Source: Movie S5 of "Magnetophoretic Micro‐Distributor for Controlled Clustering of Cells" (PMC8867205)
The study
The authors build a chip of thin Ni80Fe20 micromagnets on silicon, coated with Teflon. Cells carrying 2.8 µm magnetic beads are driven by a rotating in-plane magnetic field. The chip includes ellipse-shaped "trampoline" micromagnets, "landing" micromagnets, small rooms ("apartments") for holding cells, and two gating elements through which current (75 mA) can be applied.

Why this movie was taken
It is a test of the combined circuit with two human cell lines, THP-1 (bead-labelled through HLA-A2 antibody, standing in for effector cells) and MCF-7 (through EpCAM antibody, standing in for target cells). The trampolines have aspect ratios of 1.5 and 1.75. The movie has title cards and labelled parts, one marked "Clustering part"; that part is shown as an orange-yellow image without a fluorescence colour code. A red circular arrow marked H indicates the rotating field. Printed labels there: 130 Oe, 0.18 Hz, movie speed 10x, scale bar 50 µm. No clock is printed in the frames seen.

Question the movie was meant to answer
How do bead-labelled cells of the two types move on the circuit under the rotating field and applied currents, and where do they end up?

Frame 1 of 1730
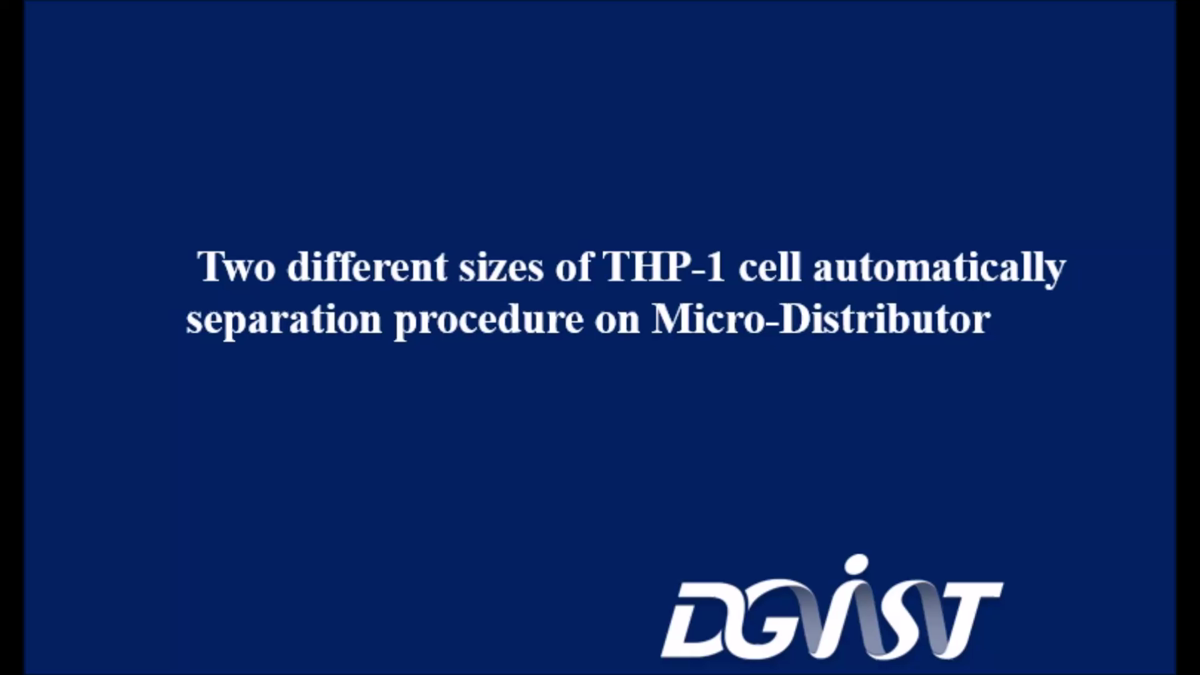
The system pairs living human cells with a magnetic track that carries them. THP-1 cells are monocytic leukaemia cells that grow in suspension, and here they take beads through antibody bound to HLA-A2, an MHC class I protein on their surface. MCF-7 cells are breast carcinoma cells of epithelial origin, labelled through the adhesion protein EpCAM. The antibody bond makes the cell a passive cargo: as the in-plane field rotates, the magnetic poles travel around each micromagnet's edge, and the bead follows them, dragging its cell through the medium. At 0.18 Hz one turn takes about 5.6 s. Such motion would not be crawling or chemotaxis, and the Teflon coating probably limits adhesion that would resist it.

The title announces separation of THP-1 cells of two sizes, so the first test is whether cell size selects the route. A larger cell meets more viscous drag and may hold its bead differently relative to the magnet, so it probably crosses the gaps around the trampolines less readily; bead number per cell could mimic this effect. Currents at the gates may then redirect cells toward the apartments.

For now only a title card is shown, so no cell's position, size, labelling or health can be judged yet.

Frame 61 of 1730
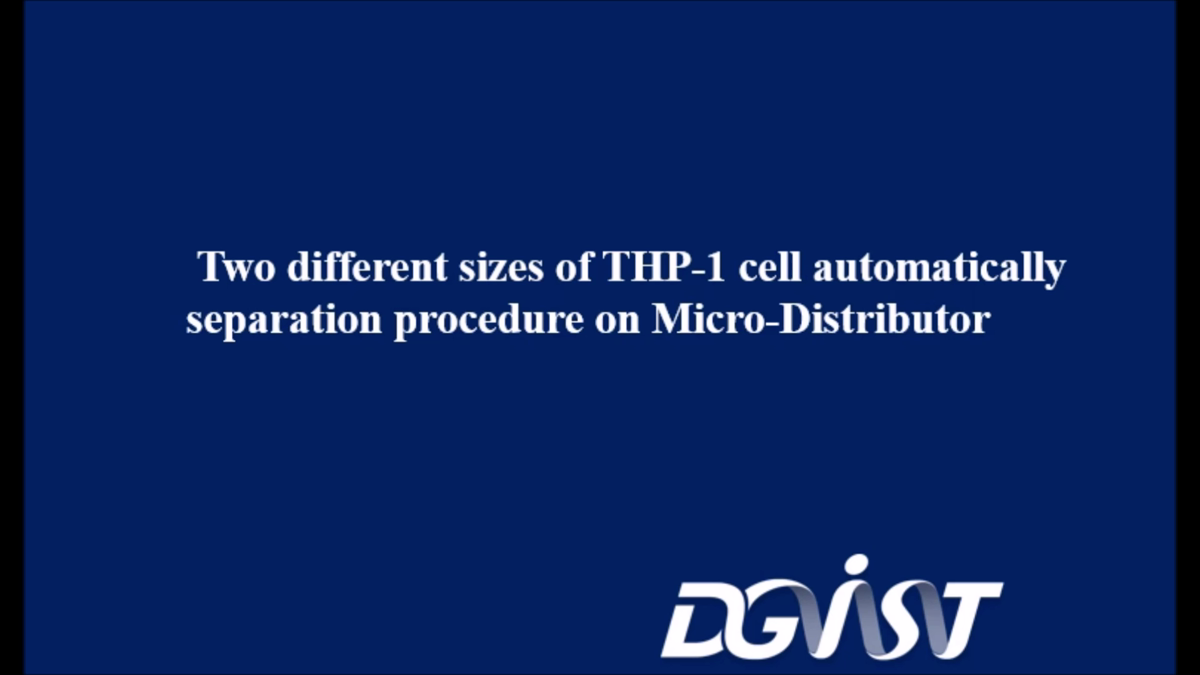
No THP-1 or MCF-7 cell has come into view yet: the same title card has stayed up over this interval, so the cells' behaviour on the magnets remains untested and the earlier idea that size selects the route is neither supported nor weakened.

The card does narrow what to look for. It names only THP-1 cells of two sizes and calls their separation automatic, which probably means that the magnet geometry and the rotating field alone should sort them, without gate current. Size spread within one clonal line is expected, since cells in culture roughly double their volume between divisions, and a larger cell may also offer more HLA-A2 and so bind more beads. Drag and magnetic pull could therefore rise together, and a clean test would need cells of different diameter carrying similar bead loads.

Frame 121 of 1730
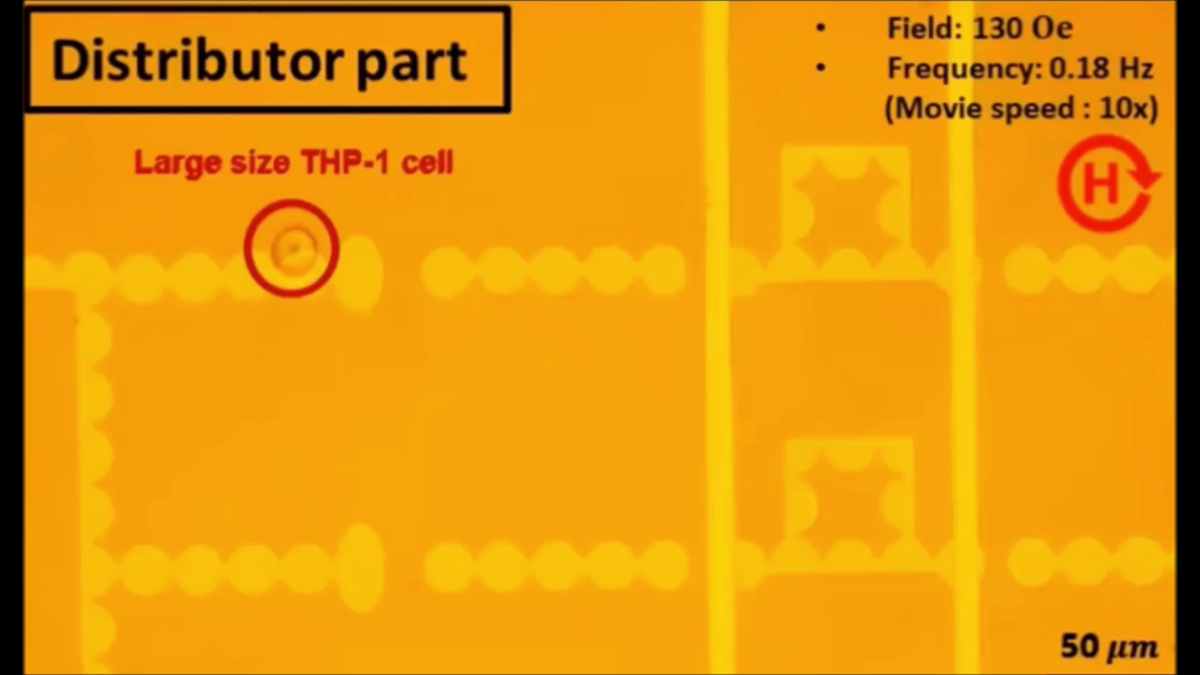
A large THP-1 cell is now on the circuit, resting against the upper edge of the top disc row, just short of the elliptical trampoline. It is round, with no visible protrusions, as expected of a suspension monocytic cell that is not gripping the surface. A dark spot inside its outline is probably a bead on its membrane, though a single plane cannot say how many beads it carries.

The field rotates clockwise, so poles should sweep along that upper edge toward the trampoline and tow the cell there; one still does not yet show movement. Beyond the trampoline lies a gap about as wide as the cell, before the landing discs and apartment. Crossing it probably depends on how far the cell body holds its bead from the magnets, as well as drag. The lower branch ends in a taller, more elongated trampoline, so the two branches may suit different sizes. No small cell is identified for comparison.

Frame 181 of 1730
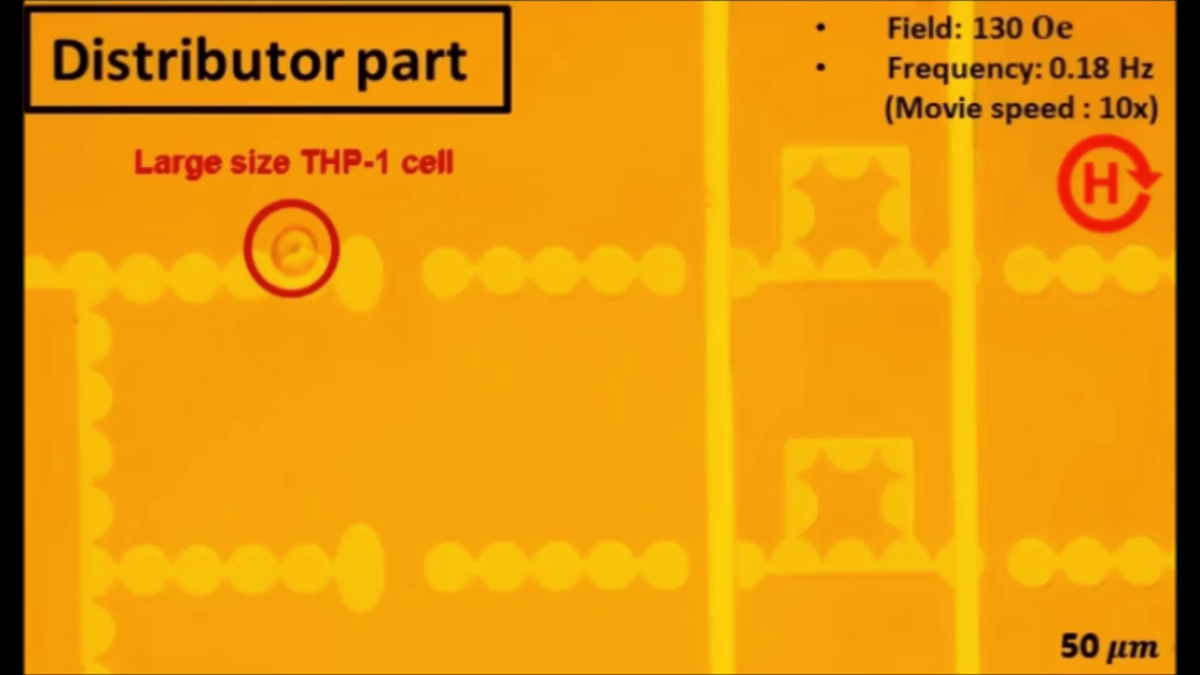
The large THP-1 cell has not moved: it stays on the upper edge of the same disc, one step before the trampoline, with its outline round and its dark spot, probably the bead, in the same place inside it. This says little about its grip or drag. If the movie plays at roughly 25 to 30 frames per second, 10x speed would make this interval about 20 s of real time, or three to four field turns, enough to carry a bead-towed cell over several discs. Even a cell stuck to the Teflon would probably rock as the poles swept past its bead, and no rocking shows. The likeliest reading is a held picture that introduces the cell, with a field not yet turning as the less likely alternative. The stillness should therefore not be counted as failed transport or as blocking by the trampoline, and the size-sorting idea remains untested.

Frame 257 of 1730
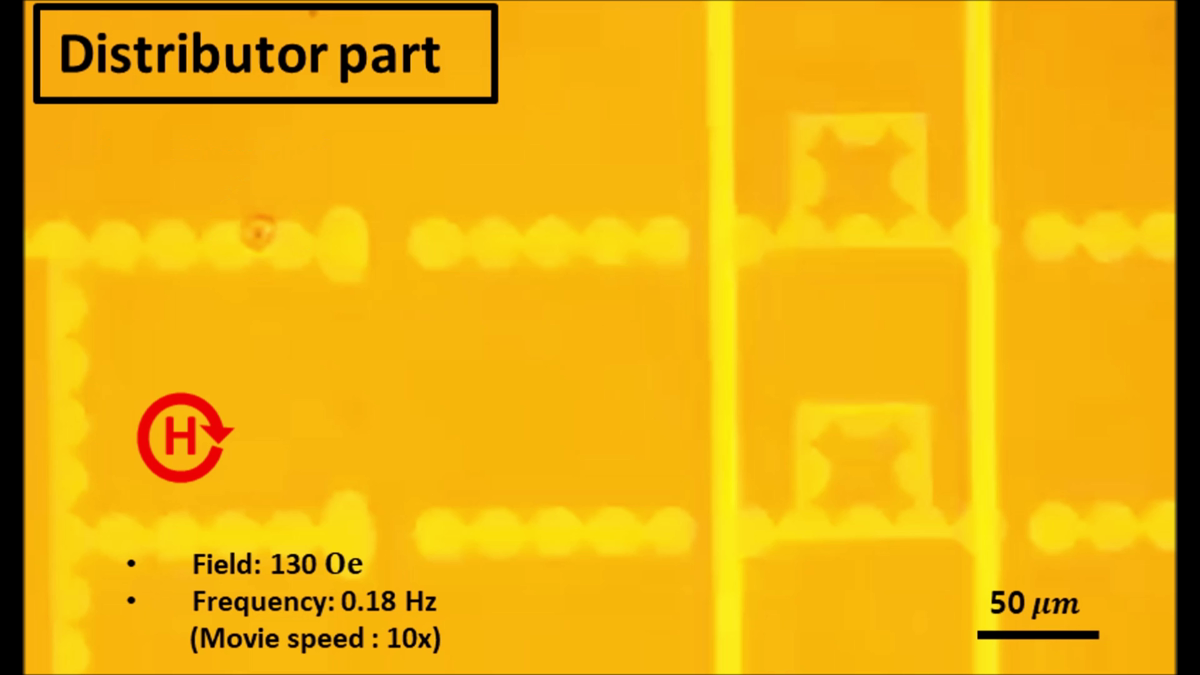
The large THP-1 cell has crossed the gap from trampoline to landing disc, so size did not stop it. Once released from the held picture, it was towed along the upper edge onto the trampoline, swung round to its far side, and next appeared on the first landing disc. This goes against my earlier guess that larger cells would cross less readily. The dark spot, probably the bead, moved from mid-cell to the cell's lower edge and then toward its trailing side, so the cell probably rolled or pivoted as the poles turned. A wide body may hold the bead away from the trampoline, weakening its hold and letting the landing magnet's pole capture it.

A separate clip then introduces a small THP-1 cell, visibly narrower than the first and narrower than the gap. It has not yet moved, so selectivity awaits its turn; bead load could still differ between the cells.

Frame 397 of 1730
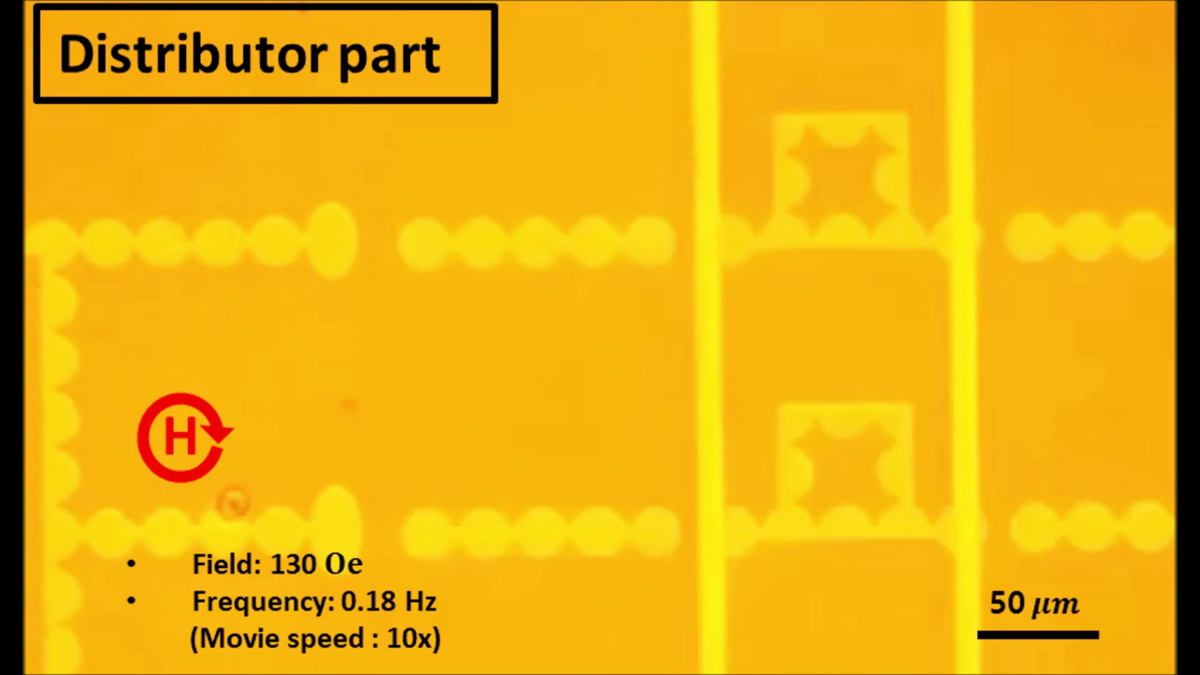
The small THP-1 cell is turned back by the first trampoline and sent to the lower branch, so the two cells shown now part ways by size under the same clockwise field. Towed along the upper edge to the ellipse, it did not cross to the landing disc; it rounded the trampoline's tip and returned along the underside of the row. It then passed down the connecting column and out along the lower row, where it now nears the second trampoline.

The route hugs the magnets' rim throughout, so no field reversal or gate current is needed to explain it. A small body probably keeps the bead close to the ellipse, whose travelling pole never loses it, while the landing disc lies out of reach. This supports the standoff idea, though one cell per size cannot exclude bead load or placement. The cell stays round and moves without stalling, arguing against firm adhesion. Whether it crosses the second gap is still open.

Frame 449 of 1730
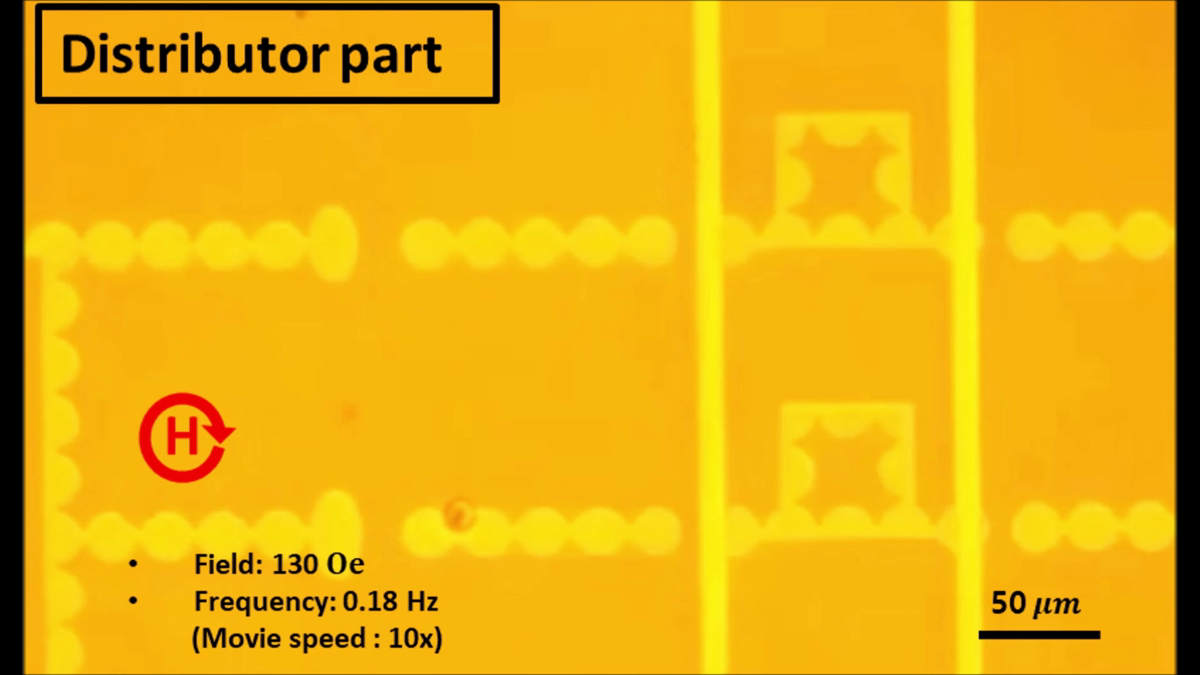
The small THP-1 cell has now crossed the second gap, completing the size-based split under the same clockwise field. Towed up to the lower, more elongated trampoline, it was next caught low on the facing side of the first landing disc. It then swept clockwise over that disc's top and settled in the notch with the second disc. The crossing was fast, taking roughly half a field turn or less if playback is 25 to 30 frames per second. The final stillness in the notch is a held picture, so it says nothing about waiting poles or adhesion.

One cell, presumably with an unchanged bead load, was retained by the first trampoline and released by the second across a similar gap. This corrects my suggestion that the landing disc was simply out of its reach: trampoline shape probably decides, with the longer ellipse weakening its hold as the pole shifts around the tip. Bead orientation could still contribute, and bead load remains an alternative to size for the difference between the two cells.

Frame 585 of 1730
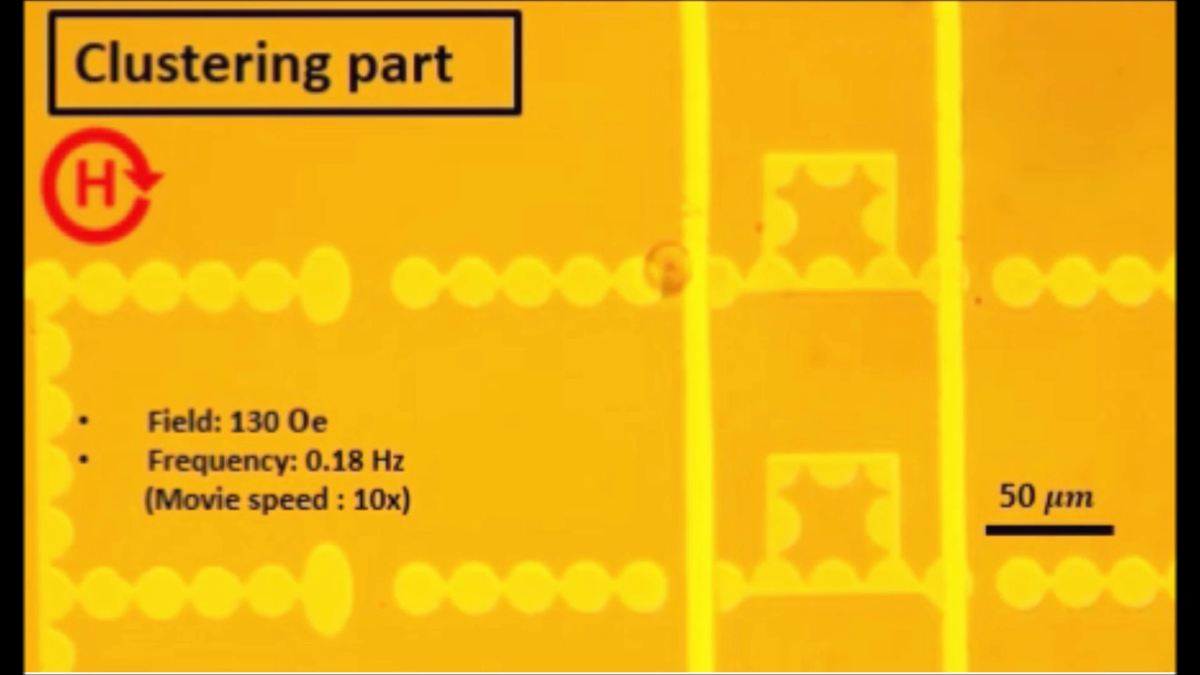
A bead-towed large THP-1 cell has reached the first gate and stopped short of the pairing room, so transport now depends on the gate as well as the rotating field. In this new clip, introduced as pairing a set number of THP-1 cells to each room, the cell moves from the top of the last landing disc round to the side facing the conductor. It stays there while the gate is marked "Current On", and it has not crossed when that marker disappears. The marker may only announce the current, so this is not yet evidence that the gate fails.

The bead is probably held by the disc's pole, with an energy barrier between it and the magnets beyond. In other magnetophoretic circuits, current in such a line lowers this barrier, so cells could be admitted one at a time. Adhesion could also hold the cell, though it arrived freely. Its outline stays round with no visible blebs, giving no sign of heating damage, and the room is still empty.

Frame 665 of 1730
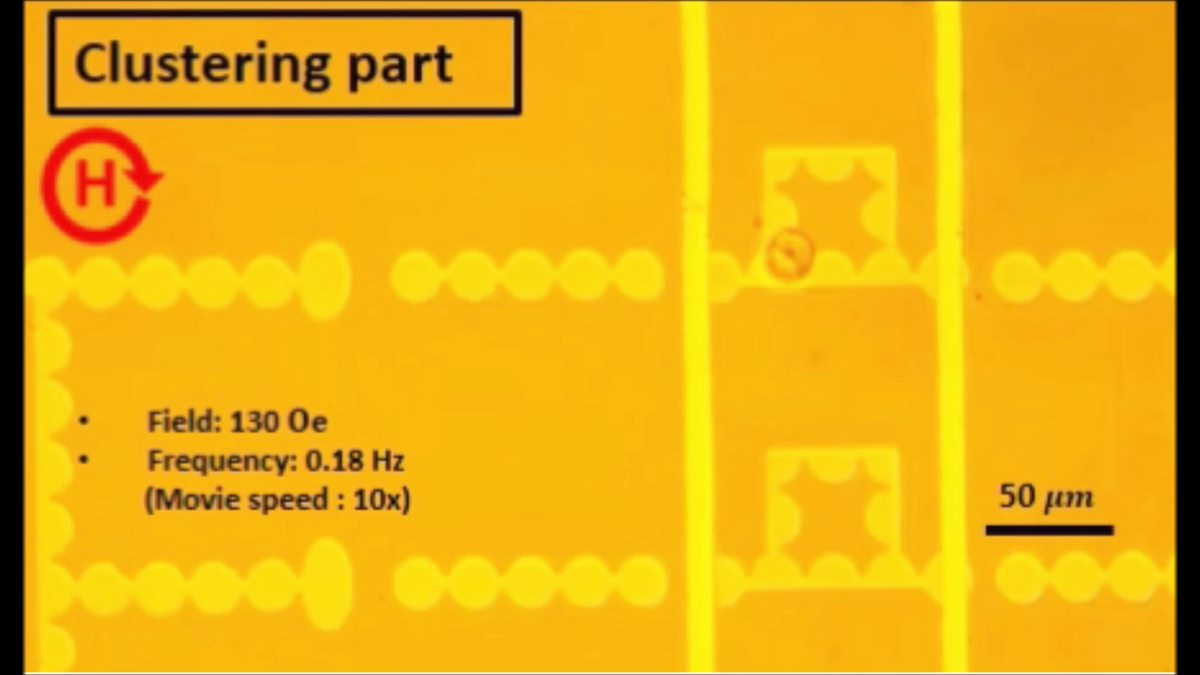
The large THP-1 cell has passed the first gate and entered the lower corner of the upper room, so its stop at the conductor was a temporary magnetic hold and not firm adhesion. It stayed at the last landing disc, then jumped about 15 µm across the conductor in a fraction of a field turn to the magnet on the far side. From there it was towed in uneven steps to the foot of the near wall and over it. That wall joins the room's base without a gap, so the bead had to cross magnetic film to reach the inner edge; the room has no doorway. The moving part covers about 50 µm in roughly three field turns at typical playback rates.

The current marker came just before the crossing, which fits current lowering the energy barrier until the next magnet could capture the bead. No current-off attempt is shown, so rotation alone is not excluded. The dark spot, probably the bead, shifts within the outline as the cell advances, suggesting that the cell rolls or pivots around its antibody-held bead.

The membrane outline remains round, with no blebs. Whether the room's inner magnets will keep the cell circling there is still unknown.

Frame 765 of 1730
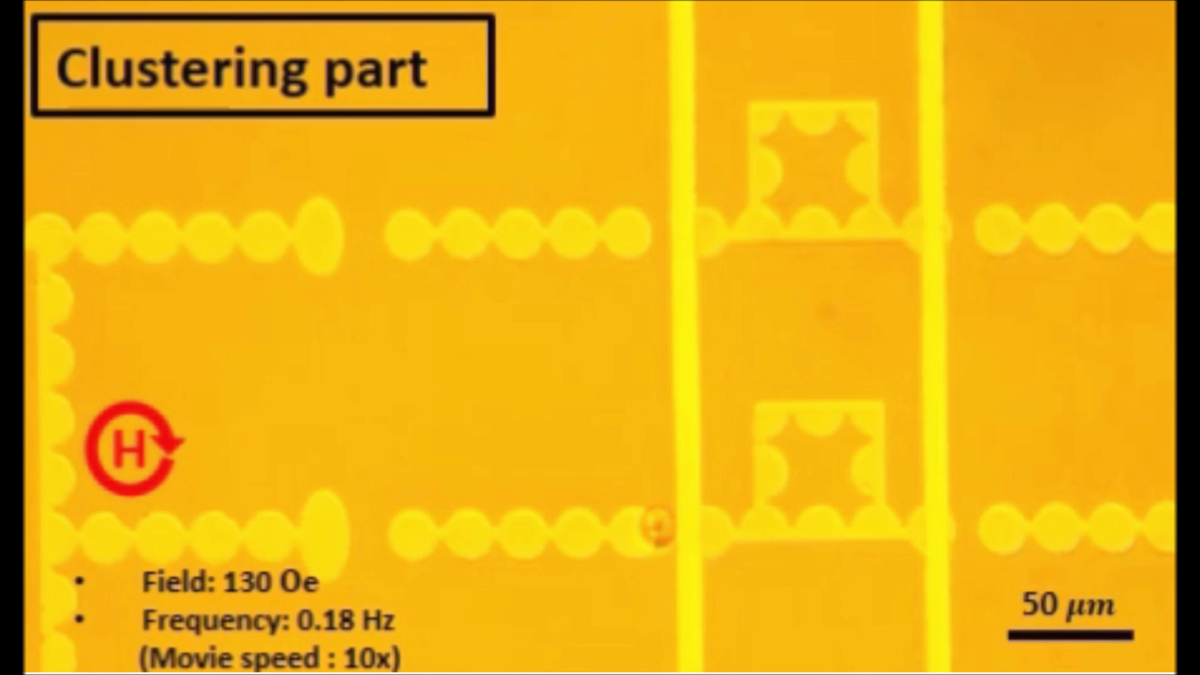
A small THP-1 cell on the lower branch is now held at the same gate that stopped the large one, so this stop does not depend on size, unlike the trampolines. In a new clip, the travelling pole tows the cell clockwise from the top of the last landing disc to the side facing the conductor. There it stays while "Current On" is shown and after the marker goes. Because the picture may be frozen for the announcement, this does not show that current failed to release it.

The bead probably sits in the disc's magnetic well, facing the same barrier as before. The conductor crosses both branches, so one pulse should act on any cell waiting at either row; admitting a chosen number would then depend on timing arrivals.

The cell remains round, with a dark spot, probably its bead, and no visible blebs. Both rooms are empty, but the change of clip means the earlier large cell cannot be said to have escaped, and its retention remains untested.

